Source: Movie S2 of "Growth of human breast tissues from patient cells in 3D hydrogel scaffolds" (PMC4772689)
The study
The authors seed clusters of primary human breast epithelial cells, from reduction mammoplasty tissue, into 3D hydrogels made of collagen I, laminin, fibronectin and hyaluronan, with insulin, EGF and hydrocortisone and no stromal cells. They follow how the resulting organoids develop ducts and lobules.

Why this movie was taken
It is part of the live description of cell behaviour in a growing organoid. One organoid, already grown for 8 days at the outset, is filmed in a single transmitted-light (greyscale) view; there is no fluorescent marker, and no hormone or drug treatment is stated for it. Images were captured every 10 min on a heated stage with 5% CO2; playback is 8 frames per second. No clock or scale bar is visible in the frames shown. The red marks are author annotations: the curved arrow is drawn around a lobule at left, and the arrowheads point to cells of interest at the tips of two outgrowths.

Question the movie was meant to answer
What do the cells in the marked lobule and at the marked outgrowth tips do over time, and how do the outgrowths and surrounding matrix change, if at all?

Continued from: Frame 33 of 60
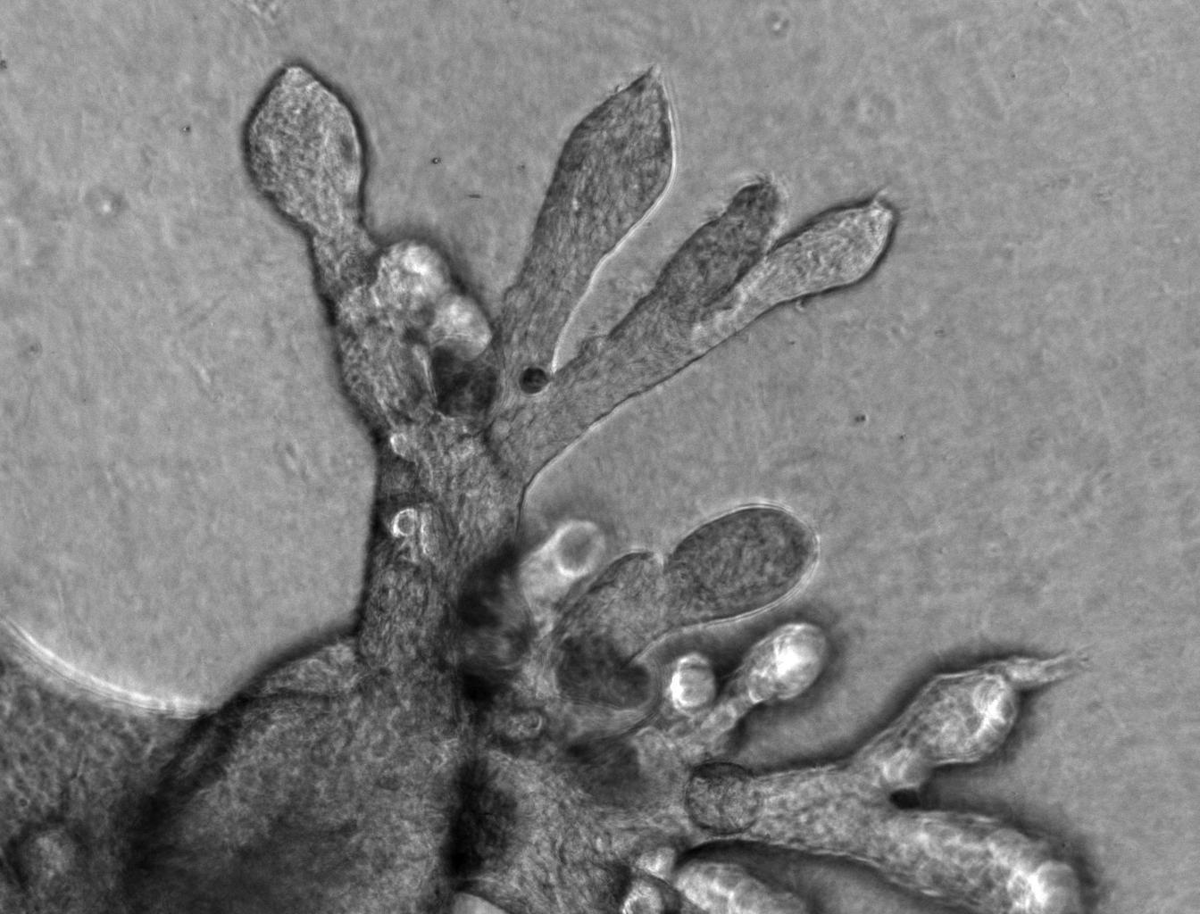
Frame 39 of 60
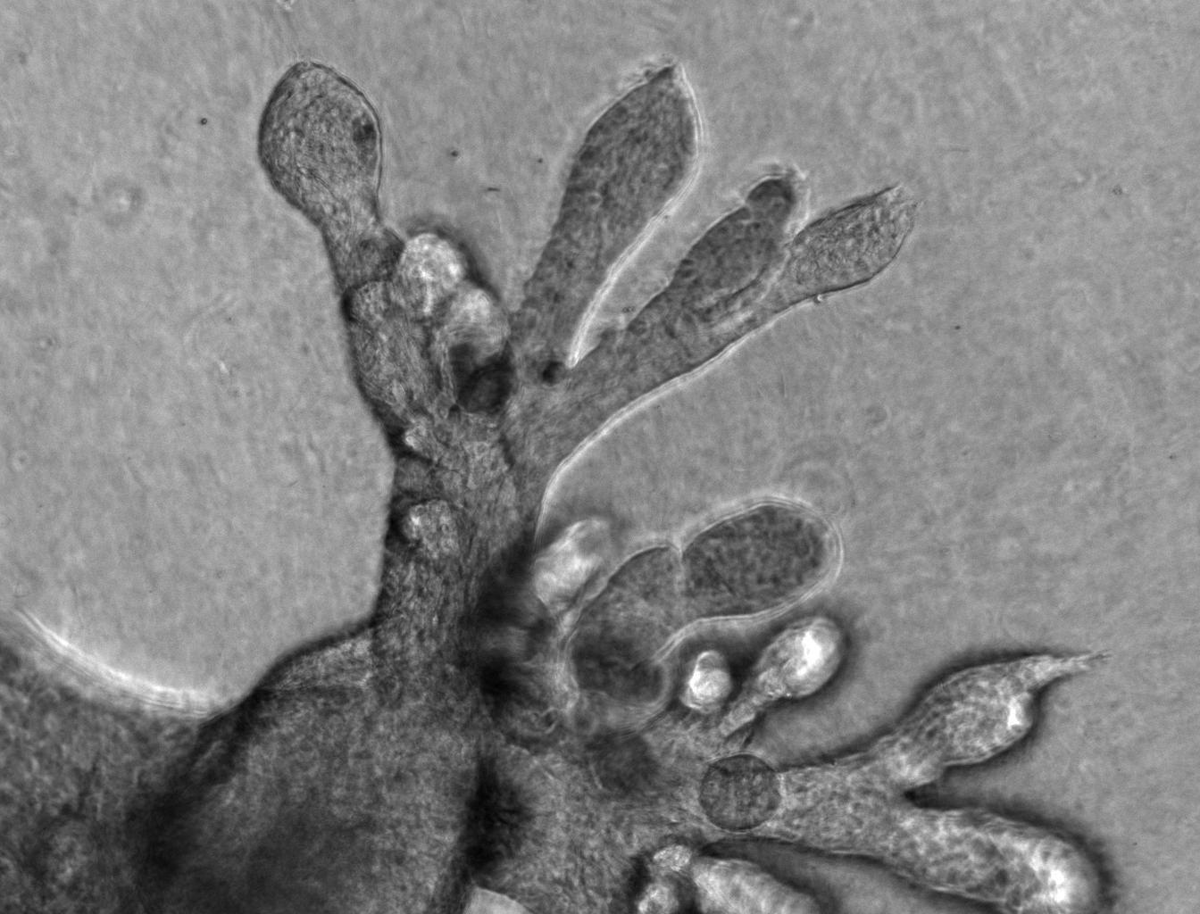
Cells in the left lobule keep circulating inside an intact margin. Over this hour the interior turns steadily in the same sense as earlier, about 8° per hour, with cells facing the neighbouring duct moving toward the apex and those on the far side toward the stalk. The neighbouring duct's tip and the gel show no consistent turn, so this is local cell movement rather than drift. The dark, cell-sized patch stays at the margin facing the neighbouring duct and only looks rounder as focus returns; it is not being carried round and may be an anchored or separate structure. The lower marked bud again turns the opposite way.

At the lower marked tip, the neck between bud and frayed process fills in, leaving a continuous, tapering spindle whose end stays on the matrix speck. Cells from the bud have probably spread forward behind an anchored leader, rather than the leader pulling the duct longer, though gradual refocusing adds uncertainty. The speck does not move relative to the surrounding gel.

The dark body at the upper fork stays put and blurs without clearly fragmenting. The middle outgrowth's internal boundary is visible again, so a fold and a persistent cleft both remain possible. The matrix shows no resolved track.

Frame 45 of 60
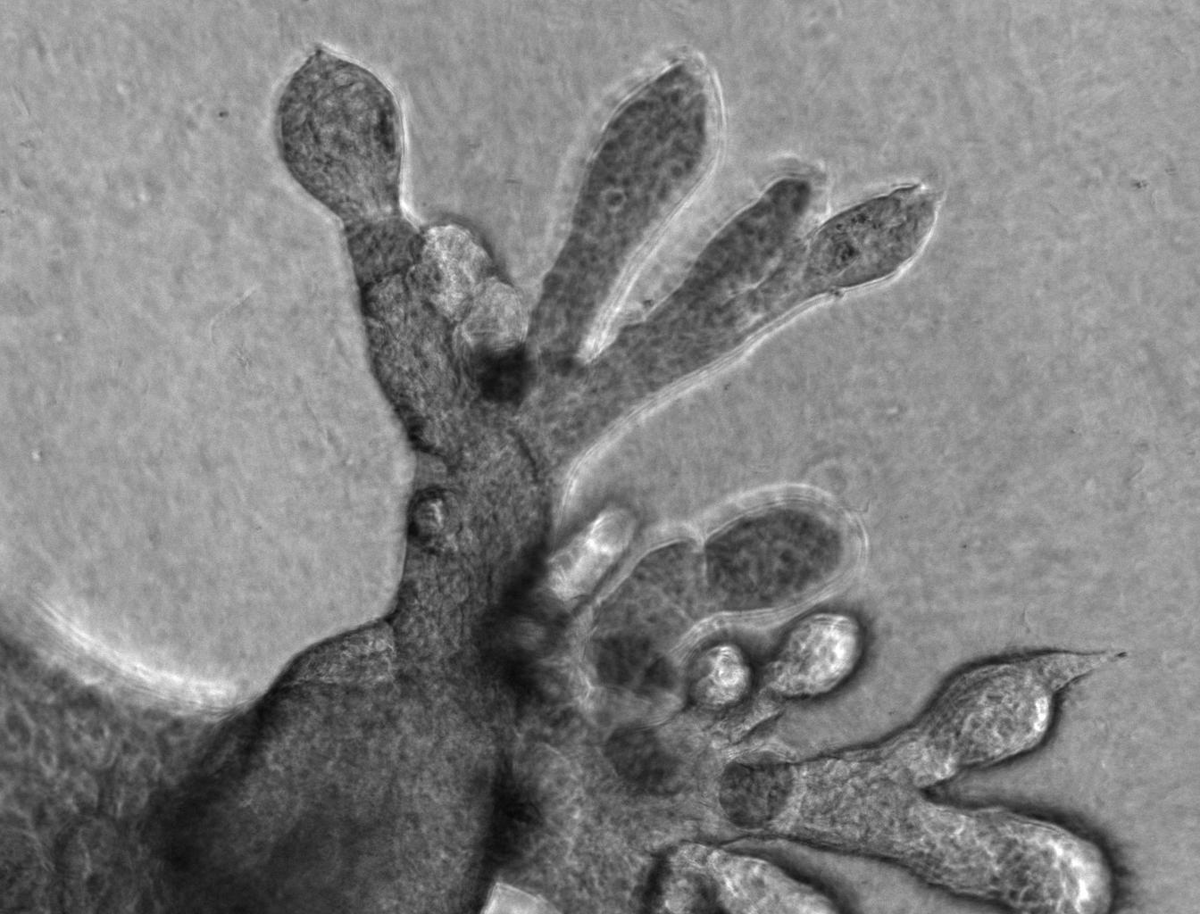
The left lobule's apex sharpens from a dome to a small peak over about an hour. It emerges gradually and extends slightly beyond the organoid's shared drift. One or a few surface cells are probably protruding or pulling on the gel, although gradual refocusing may exaggerate its sharpness. A similar small point showed on this lobule earlier, so such protrusions may come and go. Inside, cells still shift and turn in the same sense, but more slowly than in the previous hour. The dark patch stays beside the same margin and blurs, so it says nothing about turning.

At the lower marked tip, the bud rounds again and a curved border separates it from a thin wedge, while the point remains on the matrix speck and keeps pace with the gel. The forward filling seen an hour earlier was therefore reversible or partly focal, and the leader still grips without lengthening its own bud.

The dark body at the upper fork fades as focus shifts, so clearance cannot be claimed. Dark granules now visible in the outermost upper outgrowth, which is the upper marked one, could be cell debris or a new focal level. No matrix track is resolved.

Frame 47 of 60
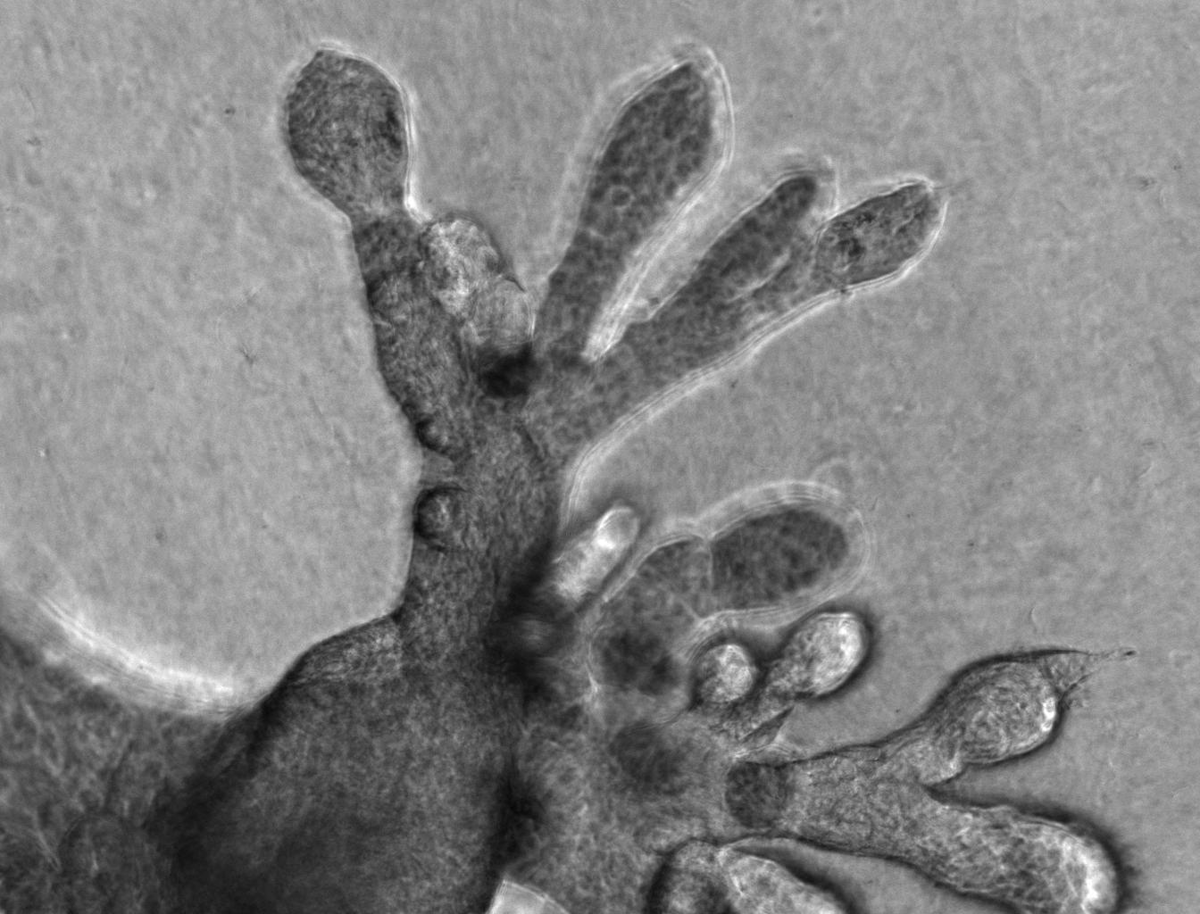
The organoid holds its architecture over these 20 min. It barely changes over the first 10 min, then duct halos and cell outlines change together in the next step, which marks a focal shift rather than a burst of remodelling. The left lobule's apical peak looks blunter in the new plane, so I was too confident in calling it a new protrusion; focus may explain much of it. The dark patch stays at the same margin, giving no further support for circulation.

At the lower marked tip, the leader's wedge looks more frayed, with a fine strand splaying beside the main process. Its point moves only with the shared drift, consistent with an anchored cell reshaping its contacts without advancing.

The new plane shows closely packed, rounded cell outlines in the upper duct beside the lobule, fitting a cohesive epithelium. The outermost outgrowth keeps its dark granules despite refocusing, making real internal debris more plausible, though dying cells cannot be identified. No matrix track is resolved.

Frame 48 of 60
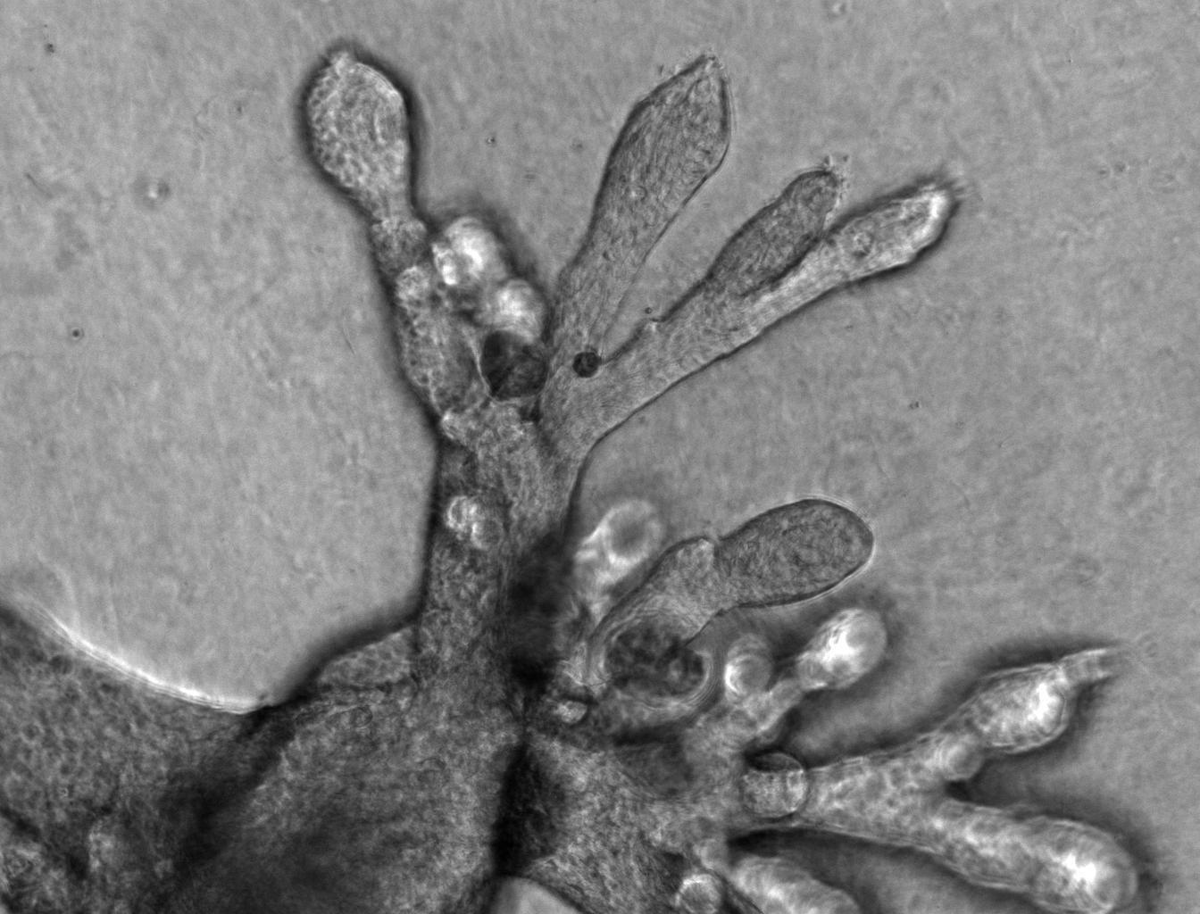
The organoid keeps its branching architecture over this 10 min step. A large focal jump explains most of the difference: gel debris, duct halos and tissue contrast all change together, so the slimmer ducts and brightened lower buds are not contraction or swelling.

The new plane again shows the dark, round body at the upper fork, sharp and in the same place. Its earlier fading was therefore focal rather than clearance, and a stable cell-sized body or small end-on bud remains possible. Fine lengthwise streaks also return along the upper ducts, supporting an elongated surface layer above or below the rounded cells seen previously; its identity remains unknown.

Small points reappear on several upper tips, including the left lobule's apex, so fine protrusions probably persist at this depth. The lobule's dark patch is lost with refocusing, which further weakens its use as evidence of rotation. The lower leader's process blurs, so neither its advance nor matrix pulling can be judged.

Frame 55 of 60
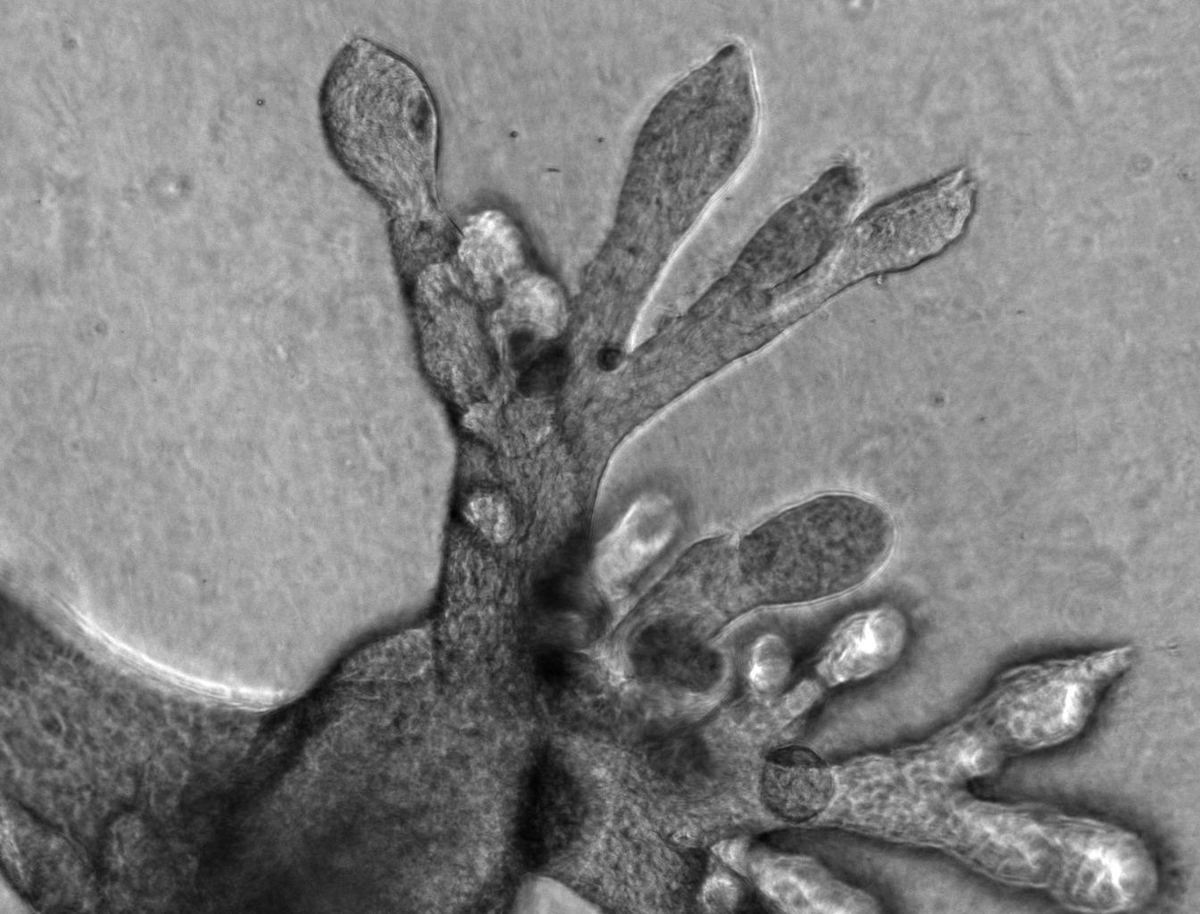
The leading cell at the lower marked tip lets go of its foothold. Early in this interval fine strands still cross from its frayed process to the matrix speck ahead; by the end they are gone, and the process, now a compact wedge, stops short by nearly half the bud's width. The speck stays with the gel and is left behind, so this is withdrawal of the protrusion rather than matrix being pushed away. Drifting focus may exaggerate the gap. The cell has probably lost or cut back adhesions it had held for hours, without having carried the duct forward.

In the left lobule, cell movement has nearly stopped. The grain and cell outlines keep their pattern from one image to the next, shifting only about a fifth as fast as they did earlier in a similar plane, and no net turn remains. The middle outgrowth and lower bud slow too. Crowding or stronger junctions can jam epithelia elsewhere, but nothing here identifies the cause. A dark, cell-sized patch emerges at the margin facing the neighbouring duct as focus returns and stays there, and the apex again narrows to a peak.

The body at the upper fork stays in place, while the middle outgrowth's internal boundary remains at its notch.

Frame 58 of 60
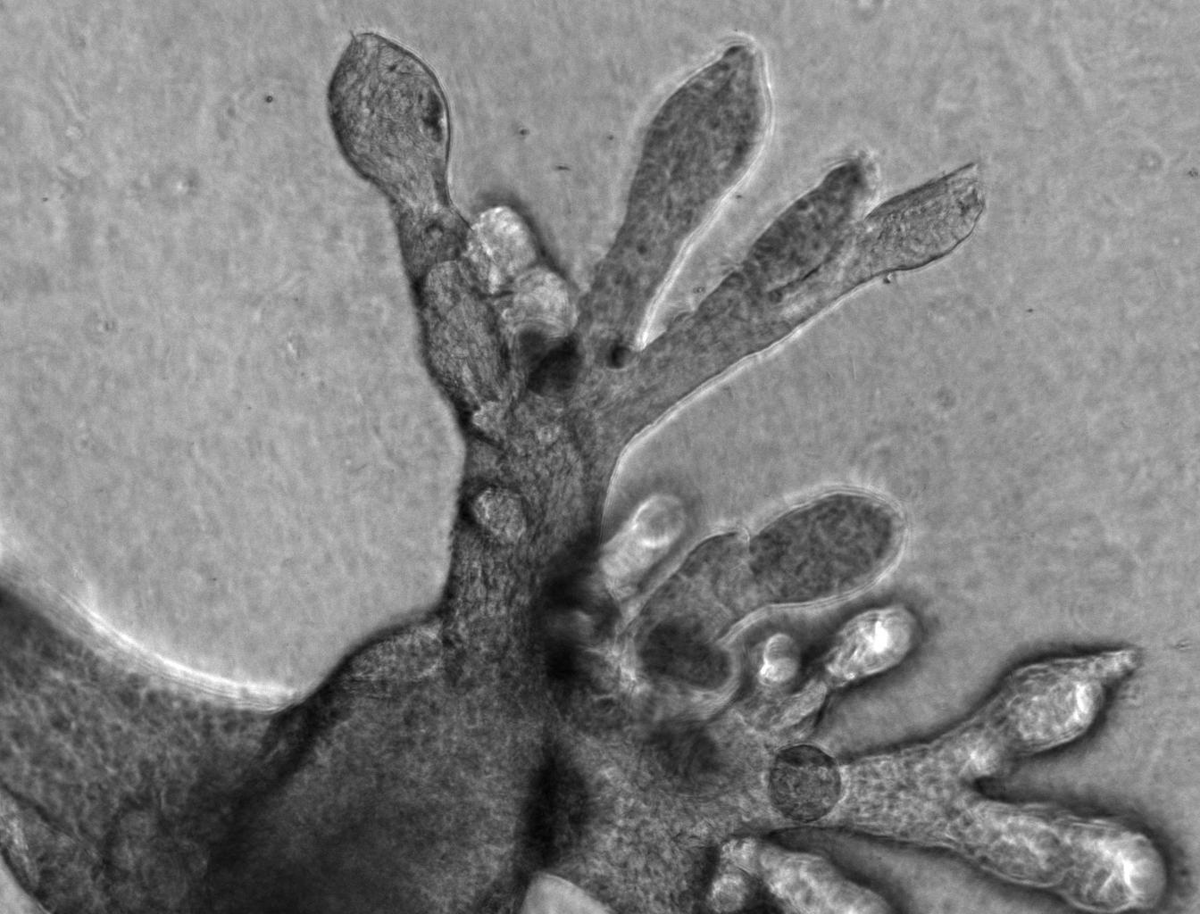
The leading cell at the lower marked tip stays withdrawn from its former foothold. Over about 30 min its wedge becomes a ragged, blunter process that ends no farther out than the shared drift predicts and still stops well short of the matrix speck ahead. The cell has probably drawn in part of its lamella while keeping some adhesion, although duct halos widen at the same time, so focus contributes. The speck moves with the gel debris rather than being drawn toward the cell. That makes a piece of matrix or debris likely and gives no sign of local matrix pulling.

In the left lobule, the dark patch stays at the margin facing the neighbouring duct, and the surrounding grain keeps its pattern from image to image, unlike the restless texture of earlier hours. Its cells have therefore become nearly still in this plane, with no net turn. The apex keeps its small peak, now with a hair-like spur, which favours a real fine protrusion. The fork body and middle notch persist.

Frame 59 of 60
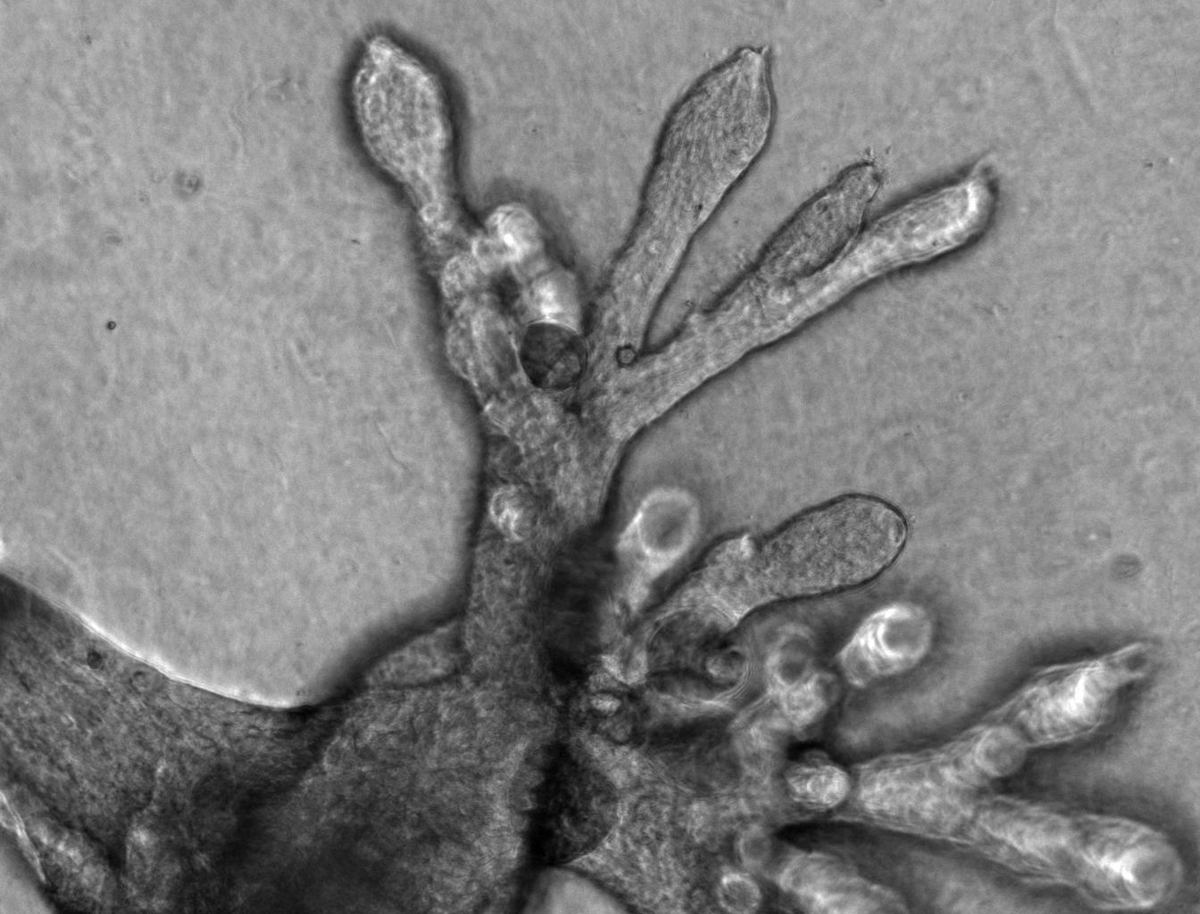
The organoid keeps its branching architecture over this 10 min step. A large focal jump changes gel debris, halos and tissue contrast together, so the slimmer left lobule and brighter lower buds are not contraction or swelling.

The new plane resolves the body at the upper fork as a small ring with a paler centre, in the same place. Its darkness was therefore largely optical, which weakens the dying-cell idea; a rounded cell or a vesicle-like body fits better. Beside it, the dark smudge on the trunk returns to the sharply bounded disc seen in earlier planes. It is a lasting structure, probably a side bud pointing along the viewing axis, so branching extends in depth too.

Upper tips again carry fine spikes, consistent with persistent small protrusions from surface cells. The lower leader's process remains without clear advance beyond shared drift. The middle outgrowth's internal boundary gives way to a small knob at its notch, so I was too firm in favouring a fold or cleft. Lobule rotation and matrix pulling cannot be judged here.

